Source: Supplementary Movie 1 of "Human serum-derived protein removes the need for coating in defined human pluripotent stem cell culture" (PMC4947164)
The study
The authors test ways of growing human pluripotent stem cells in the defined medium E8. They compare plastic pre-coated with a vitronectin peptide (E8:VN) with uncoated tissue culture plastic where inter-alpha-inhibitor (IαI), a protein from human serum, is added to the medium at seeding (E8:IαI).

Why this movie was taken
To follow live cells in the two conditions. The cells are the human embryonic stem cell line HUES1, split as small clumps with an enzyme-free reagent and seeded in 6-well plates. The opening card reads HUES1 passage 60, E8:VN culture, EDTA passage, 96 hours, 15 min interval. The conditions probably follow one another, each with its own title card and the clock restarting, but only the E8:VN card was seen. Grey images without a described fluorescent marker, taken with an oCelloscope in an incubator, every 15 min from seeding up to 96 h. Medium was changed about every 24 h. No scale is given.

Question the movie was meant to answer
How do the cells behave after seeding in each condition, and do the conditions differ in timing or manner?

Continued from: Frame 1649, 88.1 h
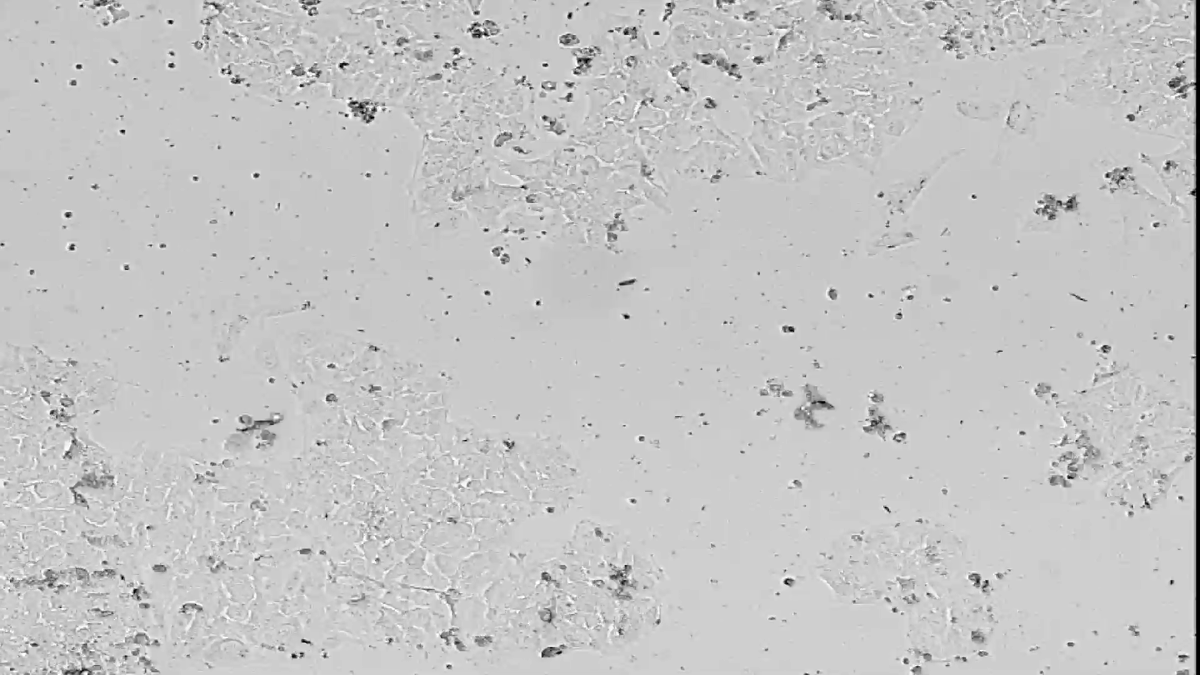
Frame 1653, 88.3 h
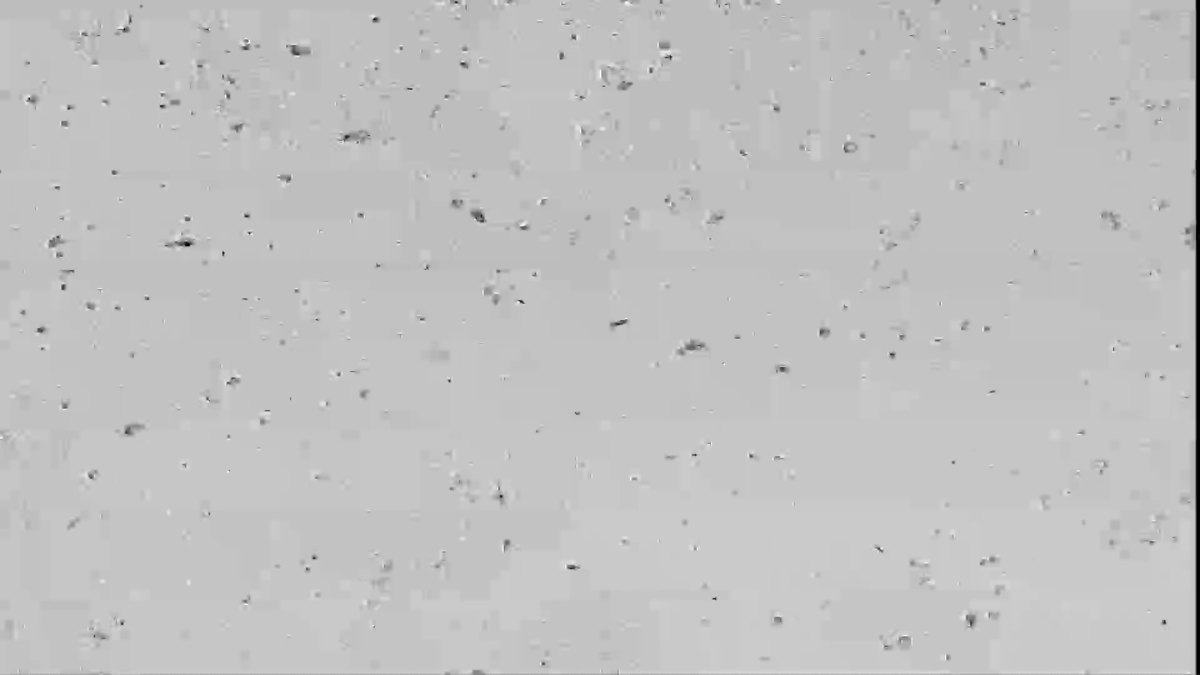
The IαI-supplied culture meets what is almost certainly its third medium change, and the loosely held bodies go first. Just before it, the lobed body right of centre swings back onto its small remnant, and the dark cluster beyond the lower sheet's rim moves outward, both while nearby debris stays still. Neither is found at its expected place after the view shifts, nor is the dark cluster between them and the right-edge colony. This weakens my earlier reading of a living, gripping cell: its movement could equally have been a weakly tethered or dying body, although fading contrast also hides detail.

Much of the dark material on the right-edge colony is gone too. The sheets' outlines are almost invisible because focus and image quality drop, so their integrin anchorage cannot be judged, though traces of the thin stretched cell below the upper sheet keep their position.

The three changes fall at nearly the same times after each card as on vitronectin, so the two runs are well aligned for comparing colony state.

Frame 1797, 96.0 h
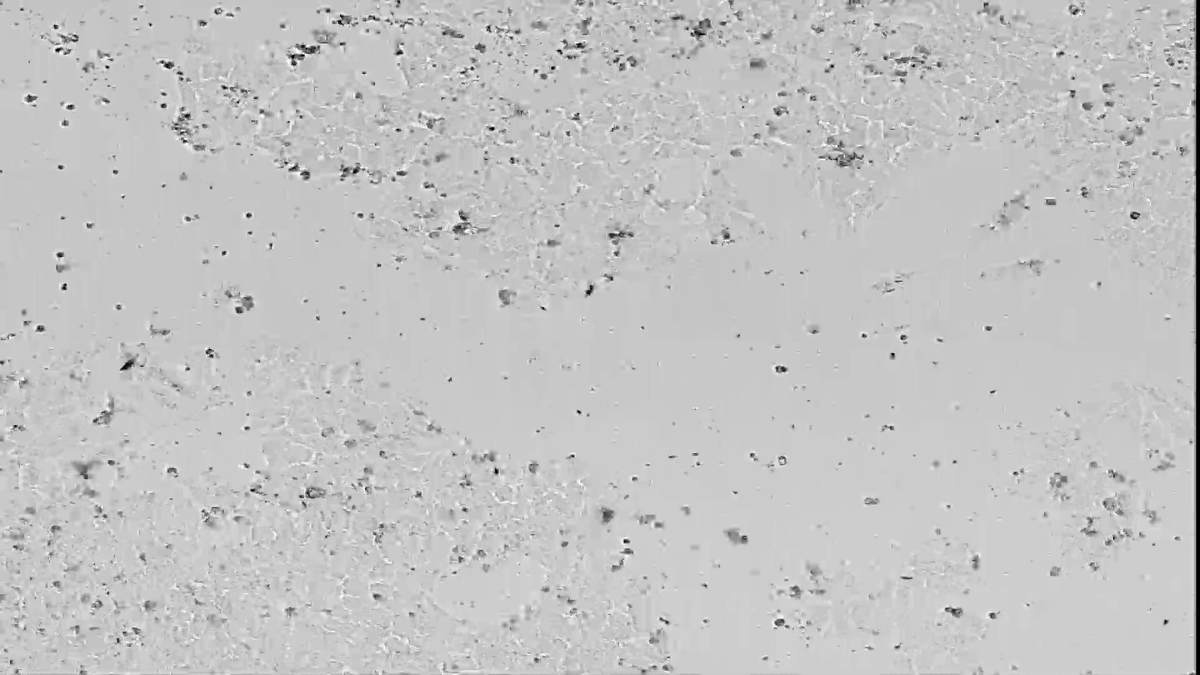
The IαI-supplied cells end the movie as broad epithelial sheets that survived the third wash. Packed outlines return within a few images in much the same places, so the faintness at 88.3 h was not wholesale cell loss. The upper sheet was strained, however: bare pockets edged by pointed, stretched cells open inside it and are conspicuous by 89.1 h, although it looked nearly closed at 88.0 h. Flow may have torn weak contacts, or the cells may have contracted. The pockets fill by about 92 h, probably as neighbours re-spread and rejoin.

The lower margin of this sheet then reaches a rod-shaped piece of debris, which turns and shifts while specks nearby stay put, probably tugged by edge protrusions. The upper sheet extends to the right edge, and the left and lower central islands form one continuous sheet. Division probably supplies the cells, though none can be followed.

Isolated cells on the right draw out a long thin process at 93.4–94.7 h that largely retracts by 96.0 h, so lone cells still lack stable spreading.

Both conditions follow the same course: early loss, few founders, expansion and fusion. IαI causes no long delay, and each culture ends covering roughly half its field, with the IαI sheets more continuous. One field each cannot establish a difference in growth or show how IαI acts.

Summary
Human embryonic stem cells need an integrin foothold below and E-cadherin contacts beside them to survive and expand. Each run shows cells for about 45 labelled hours after its card; if that spans the stated 96 h, labels run about twofold slow.

On vitronectin, clumps are loose at 3.4 h, mostly hold their places from 3.6 h, and the fastest is flat by 4.5 h. Most others fragment by about 9 h, probably by apoptosis. A few flat founders resist probable medium changes at 15.0, 25.7 and 40.0 h, while loose bodies wash away. They expand from about 18 h, three cells divide between 36 and 39 h, and large colonies nearly join by 47.9 h.

With IαI on uncoated plastic (cells from 51.6 h), several large clumps slide until about 52.1 h, flat patches appear by 52.6 h, and many cells scatter. Founders hold through changes at 63.7 and 74.0 h, fuse from about 76 h and form broad sheets by 96.0 h, with passing holes near 77 and 89 h. Spreading, merging and probably division drive growth; small groups often contract or fail.

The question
The movie answers partly. Both conditions show the same manner: heavy early loss, few anchored founders, expansion and fusion. First flattening takes about one labelled hour in each. Frames at 25.2 and 73.6 h, about equally long after the first cells, show similar cover, roughly a quarter of the field. At the ends both cover roughly half, with the IαI sheets more continuous.

IαI therefore causes no long delay, and cells with it attach to uncoated plastic. Its clumps may take slightly longer to stop moving, about an hour of true time, but they are larger and the first images may differ in age. One field each cannot show a difference in growth. Without an IαI-free control or molecular markers, the movie does not show that IαI is required or how it acts.

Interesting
1. Compact clumps can be delayed founders. With IαI, a round cluster opens by about 66 h and the right-edge oval spreads from about 69 h; a similar clump on vitronectin mostly breaks up but yields at least one spread cell. IαI might keep late attachment possible for whole clumps, but with so few clumps confidence is low. Track many size-matched clumps with a death reporter.

2. Larger colonies seem more stable, yet they are under tension. Small groups repeatedly draw in, re-spread or fail, while broad sheets open holes and close them again, once just after a medium change. Neighbour contacts may balance actomyosin pull. Confidence is moderate for the pattern, low for the cause. Seed defined clump sizes, measure traction, and inhibit ROCK or block E-cadherin.

3. Adhesion outlasts probable removal of soluble IαI, since sheets persist after all three changes. The protein may stay on the plastic, or cells may build their own matrix. Persistence is fairly certain, the mechanism is not. Trace labelled IαI, stain deposited matrix, and reseed cells on decellularised plastic.

